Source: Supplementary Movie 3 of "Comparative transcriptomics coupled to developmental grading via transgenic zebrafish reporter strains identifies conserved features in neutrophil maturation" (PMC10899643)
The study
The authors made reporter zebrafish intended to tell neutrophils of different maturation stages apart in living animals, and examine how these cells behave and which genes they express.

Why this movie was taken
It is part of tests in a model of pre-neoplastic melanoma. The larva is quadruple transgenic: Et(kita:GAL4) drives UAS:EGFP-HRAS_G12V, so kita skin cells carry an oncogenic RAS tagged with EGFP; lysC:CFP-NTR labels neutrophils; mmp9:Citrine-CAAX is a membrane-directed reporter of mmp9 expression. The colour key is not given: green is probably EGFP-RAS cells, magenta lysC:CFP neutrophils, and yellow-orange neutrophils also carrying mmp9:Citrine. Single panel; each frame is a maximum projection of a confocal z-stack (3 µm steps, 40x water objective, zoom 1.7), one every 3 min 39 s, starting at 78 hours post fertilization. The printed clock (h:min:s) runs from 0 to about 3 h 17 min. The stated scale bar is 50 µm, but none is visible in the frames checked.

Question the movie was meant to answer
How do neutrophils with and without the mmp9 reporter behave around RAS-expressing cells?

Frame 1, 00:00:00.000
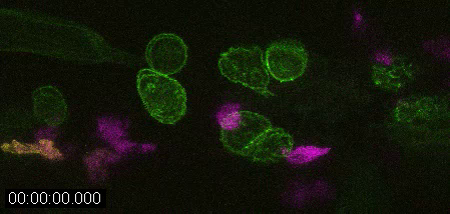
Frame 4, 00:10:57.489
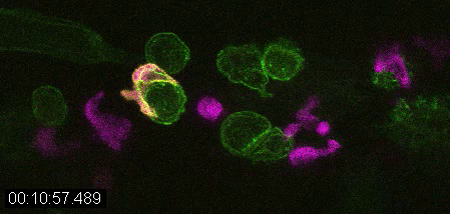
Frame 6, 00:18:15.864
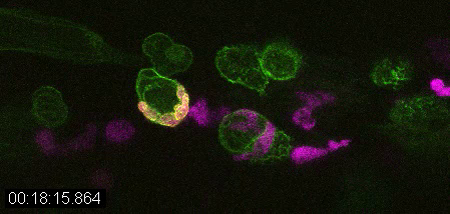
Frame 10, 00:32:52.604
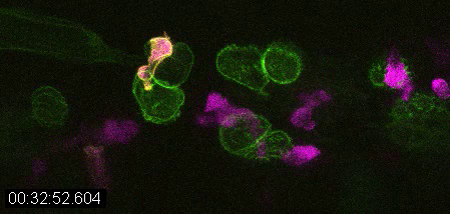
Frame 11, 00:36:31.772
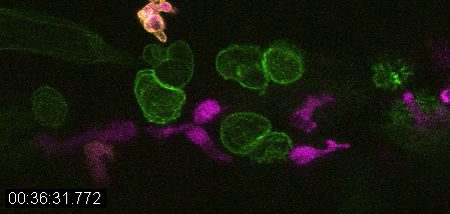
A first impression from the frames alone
One double-walled RAS cell is a reused passage or chamber for neutrophils of both reporter states, possibly a cell-in-cell arrangement. Seen: two nested EGFP outlines are present at frame 1, before the pocket is occupied. A CFP-only cell covers this shoulder at frame 2. The mmp9-positive cell fills the space between the outlines at frame 4 and moves around the inner outline at frames 5-8. CFP-only cells return at frames 13 and 24, the mmp9-positive cell at frames 38 and 44, and a CFP-only cell lies under wrinkled EGFP at frame 55. The gap narrows after each exit, but the double rim persists, and the other RAS cells shown have no comparable pocket. Inference: this could be a deep fold, a slit between two RAS cells, or one RAS cell partly enclosed by another, with neutrophils slipping into the space as in emperipolesis. A pre-existing elastic gap may direct traffic whatever the mmp9 reporter level.

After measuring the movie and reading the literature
Neutrophils revisit a double-outlined cell, not uniquely
Neutrophils with and without the mmp9 reporter repeatedly visit one cancer-gene-expressing skin cell that shows a double outline, but neighbouring cells show similar outlines and visits, and the flattened movie cannot show whether the neutrophils enter a chamber or just crawl over or between overlapping membranes.

The test that would settle this, EGFP membrane above and below the neutrophil slice by slice, cannot be run: the movie is a maximum projection.

What is there: one RAS-expressing skin cell carries two EGFP contours at its upper-left shoulder from the first frame, before neutrophils reach it, and they persist in nearly all sampled frames. Over three hours about five CFP-only visits and three mmp9+ episodes reach its shoulder or face. Signal lying cleanly between the contours is seen in 2 of 5 and 1 of 3 of these. EGFP covers the crescent even when a CFP-only neutrophil fills it, far above the green of free neutrophils, so some RAS membrane lies over or under it.

What is not there: the cell is not unique. Two of four other measured RAS cells show double contours, one without any neutrophil at frame 1, one around a CFP-only neutrophil at frame 14. The shoulder is not a preferred site by my count: 9 entries per sector there, 9 at the lower right, and the lower RAS cell has neutrophil signal at its rim in 45 of 55 frames against 29. Neutrophils are not confined: at frames 24, 37 and 55 they lie across the face and outside the outline. So 'directs traffic' is not supported.

I first read the gap as a dent. That test came out against me at this cell: the inner contour sits at 18.5 px with a CFP-only neutrophil and 19.5-21.5 px in nearby empty frames. The larger shift with the mmp9+ cell is citrine light, not proof of EGFP movement. At the lower cell a new inner contour appears in 1 of 3 events.

The simplest account is a standing fold or overlap of RAS membranes, flattened by projection, with neutrophils crawling over, under or between them (inference, about 70%). Emperipolesis or cell-in-cell is possible but has no positive evidence.

Movie 2 shows a neutrophil crossing a RAS-cell junction but no nested contours: 0 of 1. The paper already says neutrophils spread over and crawl on RAS cells and trace their outlines; Fig. 2j shows similar crescents in another cluster, and Fig. 2i has magenta ring footprints. Contacts with RAS cells and neutrophils squeezing between and deforming healthy zebrafish keratinocytes are published. What is left is small: one long-lasting double outline visited by both reporter states, and a reminder that projections cannot separate spreading over a cell from moving in a cleft.

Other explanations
1. One RAS cell dented by the neutrophil, dented and full levels projected together (about 12% as the account of A; likelier for E frame 14). For: E gains an inner contour in 1 of 3 CFP-only events. Against: A's contours exist before visits and do not move at frame 12.
2. One RAS cell partly enclosing another (about 8%). For: nested contours in A, ring in B. Against: no separate inner body resolved; a cell whose width varies with depth gives the same picture.
3. Neutrophils inside a RAS cell, emperipolesis (about 5%). For: CFP bounded by the contours at frame 12. Against: visits mostly one to two frames, signal crossing the outline at 24, 37, 55; no axial data.
4. Artefact: bleed-through, splice, compression (about 5%). Against: free CFP-only cells give G 16-20; no duplicate frames, stable brightness. For: citrine does contaminate green, and motion causes row jitter.
Separate claim, that the gap directs traffic: not supported. The shoulder has 9 entries per sector against 9 at 60-90 degrees, and E is occupied more often than A. No formal chance model was run.

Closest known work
Nearest: PMC10899643 (source, opened): neutrophils spreading and crawling over RAS cells and tracing their outline. Left as new: only that one RAS cell has a lasting double outline and is visited by both reporter states.
PMC3001901 (opened in passages): kita V12RAS-eGFP zebrafish; leukocytes make prolonged contacts and tethers, go to and from clones, and their footprint nearly covers RAS cells; engulfment is of transformed-cell material by leukocytes. No double outline in the passages read.
PMC12140350 (opened in passages): neutrophils deform basal keratinocytes in zebrafish epidermis; an in vitro interface relaxes after passage. Healthy skin, no RAS.
PMC12889812 (2026 preprint, opened in passages): neutrophils dilate paths between zebrafish epithelial cells. Healthy skin, no RAS.
PMC11816126 (review, opened in passages): live neutrophils inside tumour cells and megakaryocytes; matches only the reader's inference.
Abstract only: PMC6494422, PMC6260552, PMC4585460, PMC8120001, PMC4221567.

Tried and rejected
My own first claim, a reversible dent at A measured at 10 px, was withdrawn: it rests on citrine in the green channel, and the CFP-only test at A came out against it. Two rim detectors found second peaks even in cell C without a visible double wall; the dip-normalised one missed B's visible ring. The automatic citrine class also picks up EGFP/CFP overlap, so reporter state was judged by eye. Registration gave shifts to 4.7 px late, so late trends are approximate. Search for in-vivo entosis with RAS in zebrafish epidermis gave no matching paper. No absolute scale used.

